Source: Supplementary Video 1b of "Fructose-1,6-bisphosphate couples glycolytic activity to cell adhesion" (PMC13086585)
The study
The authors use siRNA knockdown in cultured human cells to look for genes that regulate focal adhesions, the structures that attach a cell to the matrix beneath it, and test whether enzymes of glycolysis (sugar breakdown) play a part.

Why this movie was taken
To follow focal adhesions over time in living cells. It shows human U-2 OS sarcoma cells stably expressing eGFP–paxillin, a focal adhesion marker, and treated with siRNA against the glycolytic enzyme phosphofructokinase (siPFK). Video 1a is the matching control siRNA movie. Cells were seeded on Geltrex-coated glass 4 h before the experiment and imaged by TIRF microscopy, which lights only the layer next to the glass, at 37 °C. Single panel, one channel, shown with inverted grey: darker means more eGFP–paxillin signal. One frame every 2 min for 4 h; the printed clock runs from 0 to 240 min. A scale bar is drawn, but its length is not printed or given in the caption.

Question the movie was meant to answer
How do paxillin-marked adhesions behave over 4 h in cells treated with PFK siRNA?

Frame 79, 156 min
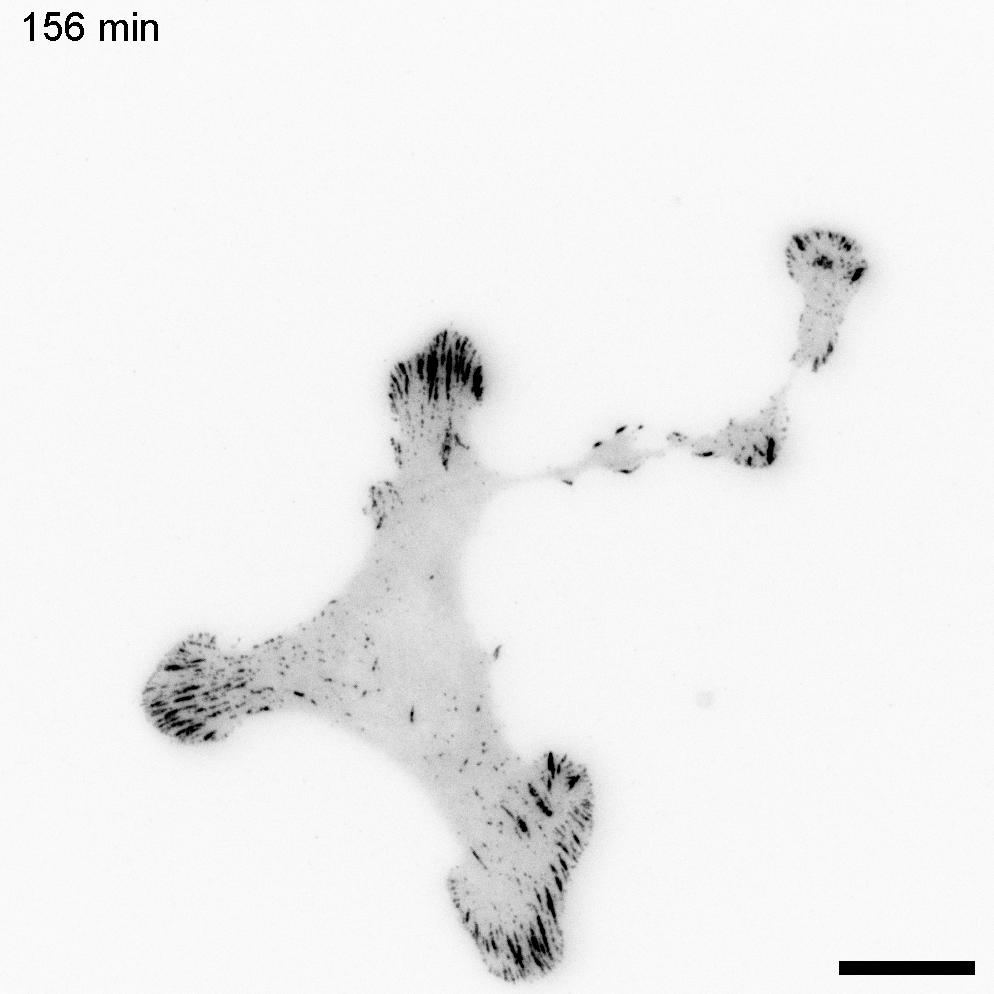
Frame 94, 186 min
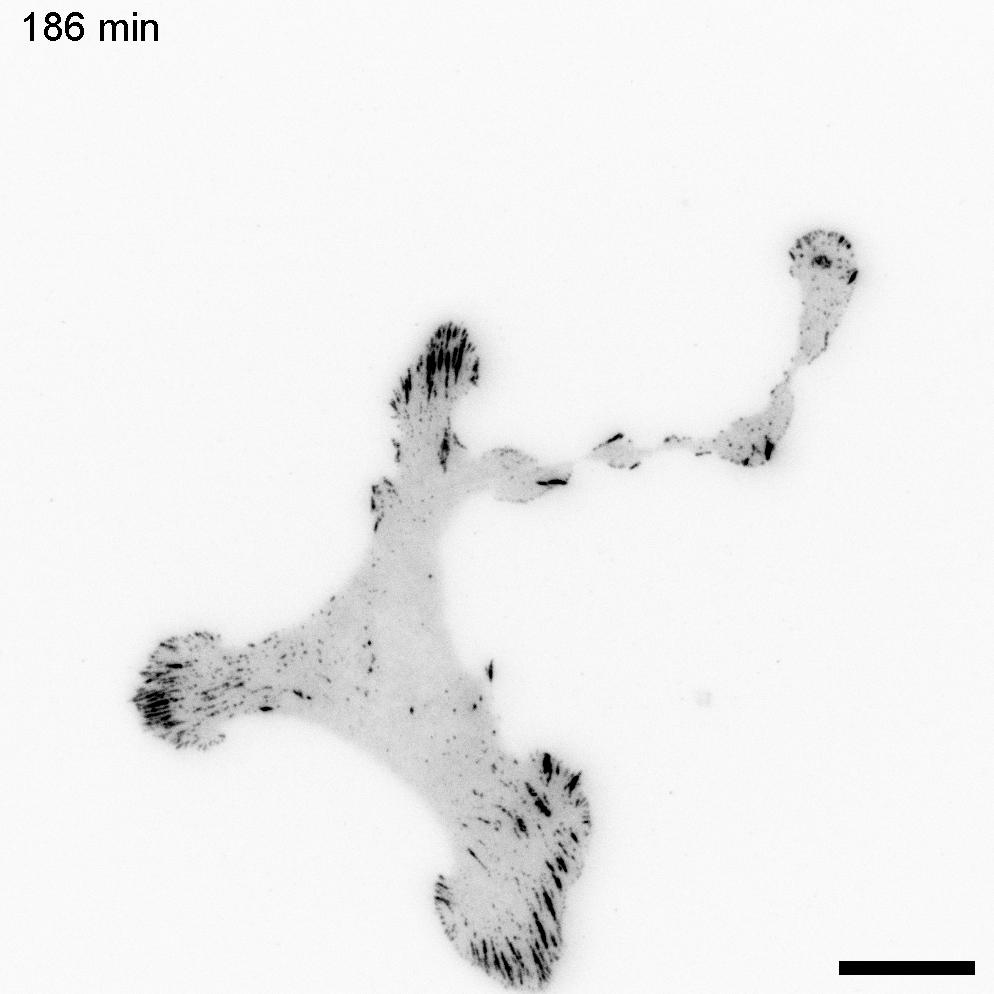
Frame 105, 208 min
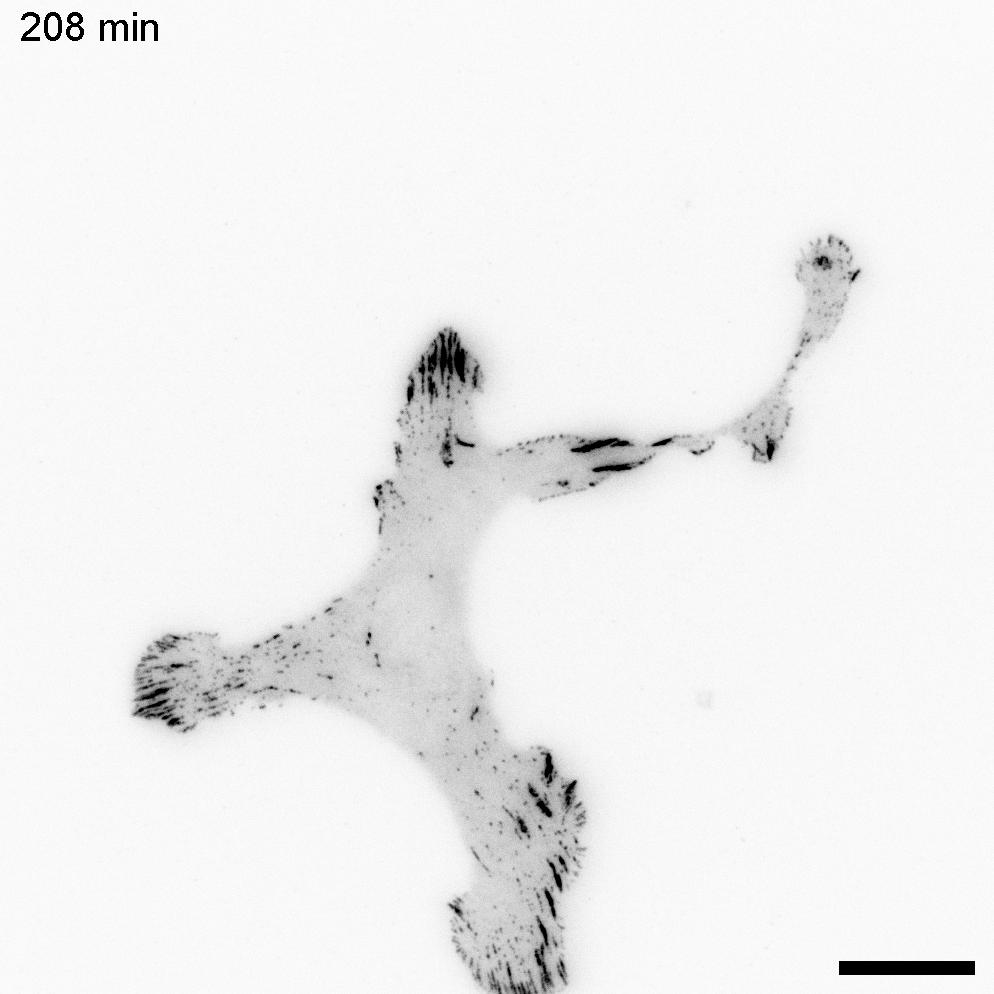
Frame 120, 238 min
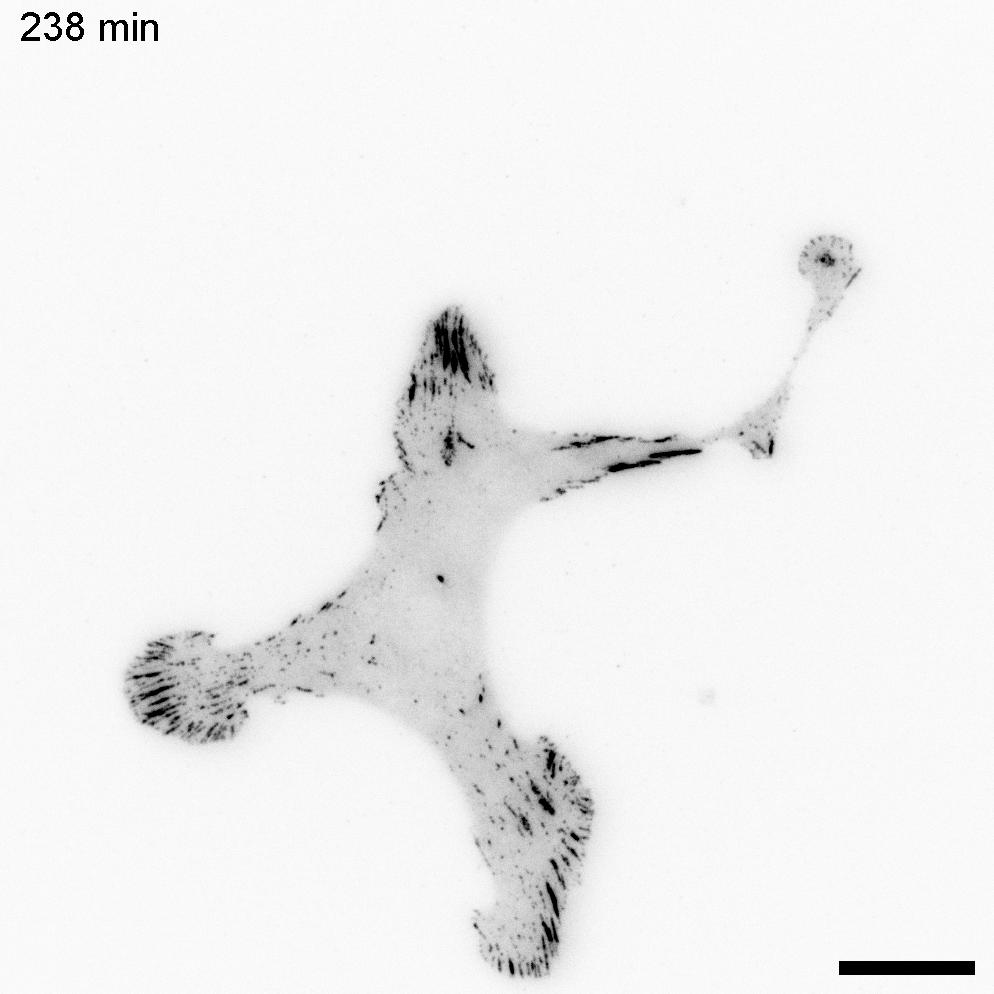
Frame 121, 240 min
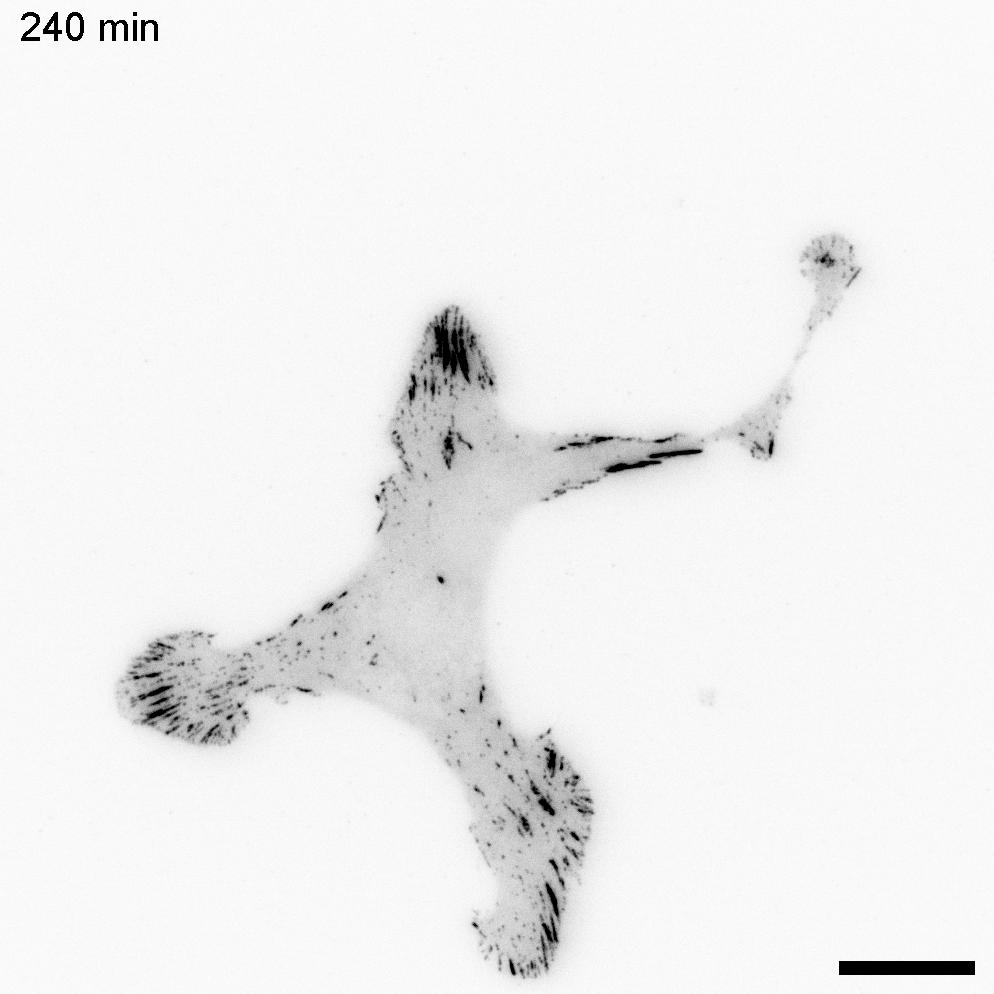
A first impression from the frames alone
Adhesions strengthen outward in a relay along the rebuilt stalk. Seen: a faint stalk adhesion is present from about 166 min but becomes a large plaque only when the spreading pad reaches it at about 184 min. Adhesions on the next island enlarge by about 198-200 min, the first one shrinks by 208 min, and more distal plaques lengthen by about 224 min. Known: adhesions connected to contracting actin can grow under load, and unloading favours disassembly. Inference: load may pass from one site to the next as membrane and actin join the islands, a stepwise way of building an extension without a broad lamella.

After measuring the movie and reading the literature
Adhesions enlarge as the spreading edge reaches them
In one cell re-extending along a thin stalk, attachment sites already on the stalk mostly enlarged within a few minutes of the spreading edge reaching them, the nearest first and the farthest last, and the first one dissolved while later ones grew; cells with and without the enzyme knockdown showed similar growth behind a moving edge.

Force, actin and membrane were not imaged and myosin was not blocked, so the proposed passing of load is untested. What can be tested is timing, in one event in one siPFK cell, with three other cells for comparison.

Between 166 and 224 min the cell re-extends toward islands of itself joined to the body by a thin stalk that already carries small paxillin plaques. A broad pad advances along the stalk from 180 min. Plaque A rises from 60 to 394 px between 178 and 188 min as the front reaches it (184 min), and is down to 16 px by 212. B and C, on the next island, grow from about 190-194 as pad and island join. E grows from about 206, as the front arrives at 208. A is first and E last at three of three thresholds; B, C and D cannot be ordered. That is a coarse three-step sequence.

Growth was compared with edge arrival in fixed bins. In this event 7 of 10 reached bins grew, 6 of the 7 within 6 min of arrival. Across four cells, 30 of 33 grew and 26 of 30 were within 6 min. But among 8 bins already holding a sizeable plaque, 3 began growing 12-14 min before the edge came. Arrival is therefore a good predictor, not a strict trigger.

Two details alter the first reader's picture. B and E lengthen toward the cell body, not outward. And E is a regrowth: a plaque of about 200 px there collapsed at 178-186 min as A grew. An earlier rebuild of the same stalk was less ordered, so the relay is seen in one of two rebuilds. Focus, background and splicing do not explain it.

It is not special to PFK loss. Growth behind the edge occurs in both controls and in the siALDOA cell. In control 1a, however, plaques form new behind the edge instead of waiting ahead of it. In the siALDOA cell plaque area follows one advance, retreat and second advance of the pad.

Hu et al. 2014 describe filopodial shaft adhesions that elongate rearward and mature when overrun by a lamellipodium, dependent on myosin activation. U2OS work warns that plaque size is not a load gauge. The source paper's Fig. 4 shows this cell only for 0-50 min, on another arm, and I found no mention of the event in the parts read. It is a modest new case of a known behaviour. What remains new is the crossing of several islands in turn with distal collapse, once, in one cell.

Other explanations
Load handed from plaque to plaque, beyond edge arrival: about 12%. For: A falls (420 to 16 px, 196-212) while B and C rise; old E falls (212 to 57 px, 178-186) as A grows; some waiting plaques grow before the edge arrives, as tension through a tether could do. Against or untested: no force readout; one event; inner turnover behind a front is ordinary; U2OS adhesion growth above a low myosin threshold is insensitive to tension magnitude.

Local growth and island activity unrelated to arrival, order partly coincidental: about 14%. For: B, C, D unordered; plaques chosen afterwards; 3 of 8 occupied bins grow early; two bins in the earlier rebuild grow without body-front arrival; lags were searched only from -16 to +20 min, so about a third would fall within 6 min by chance. Against: 26 of 30 did, and siALDOA plaque area follows both advance and retreat.

Imaging artefact (focus, TIRF depth, display, splicing): about 2%. Against: stable body and background, opposite changes at neighbouring plaques. Gaps may still be tethers lifted out of the TIRF field, which could make 'early' growth only look early.

PFK-specific behaviour: about 2%. Growth behind the edge occurs in both controls and siALDOA; rates were not compared between conditions.

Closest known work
Nearest: PMC4167701 (opened at passages), Hu, Wehrle-Haller and Vogel 2014. Same: adhesions formed ahead on a thin process elongate rearward as the lamellipodium approaches, and mature when overrun and the front pauses; MLCK inhibition blocks their growth. Rearward elongation before contact also fits the early-growing bins here. Its introduction cites paxillin and lamellipodium arrival in fish fibroblasts and keratinocytes. Differs: b3-integrin, REF52, filopodia in first spreading, single adhesions. Left as new: only that several islands on one stalk are crossed in turn, with the old distal plaque collapsing as the inner one grows (1 event, 1 cell).

PMC3726642 (opened at passages), Stricker 2013, U2OS paxillin: adhesions elongate along an actin template with rising traction, lifetime about 55 min, but growth is insensitive to tension magnitude above a threshold.

PMC7614879 (abstract only): retraction fibres as memory of interphase shape after mitosis. PMC12494029, PMC11217342 (abstracts only): traction changes before disassembly at single adhesions.

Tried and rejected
- Strict five-plaque order: rejected; B, C, D tie.
- Outward growth of each plaque: rejected for B and E; inner ends move toward the body.
- Rule that waiting plaques never grow before arrival: failed in 3 of 8 occupied bins.
- Enlargement of waiting plaques in siCtrl 1a: rejected; plaques form new behind the edge.
- Earlier rebuild in the main movie as a second relay: not supported; no usable front along the line, less ordered by eye.
- siPFK specificity: not supported.
- Debris as drift marker: too weak.
- Whole-arm brightening: other arms do not rise in step.
- Blob tracking after about 220 min merges C with E, so fixed regions are used.

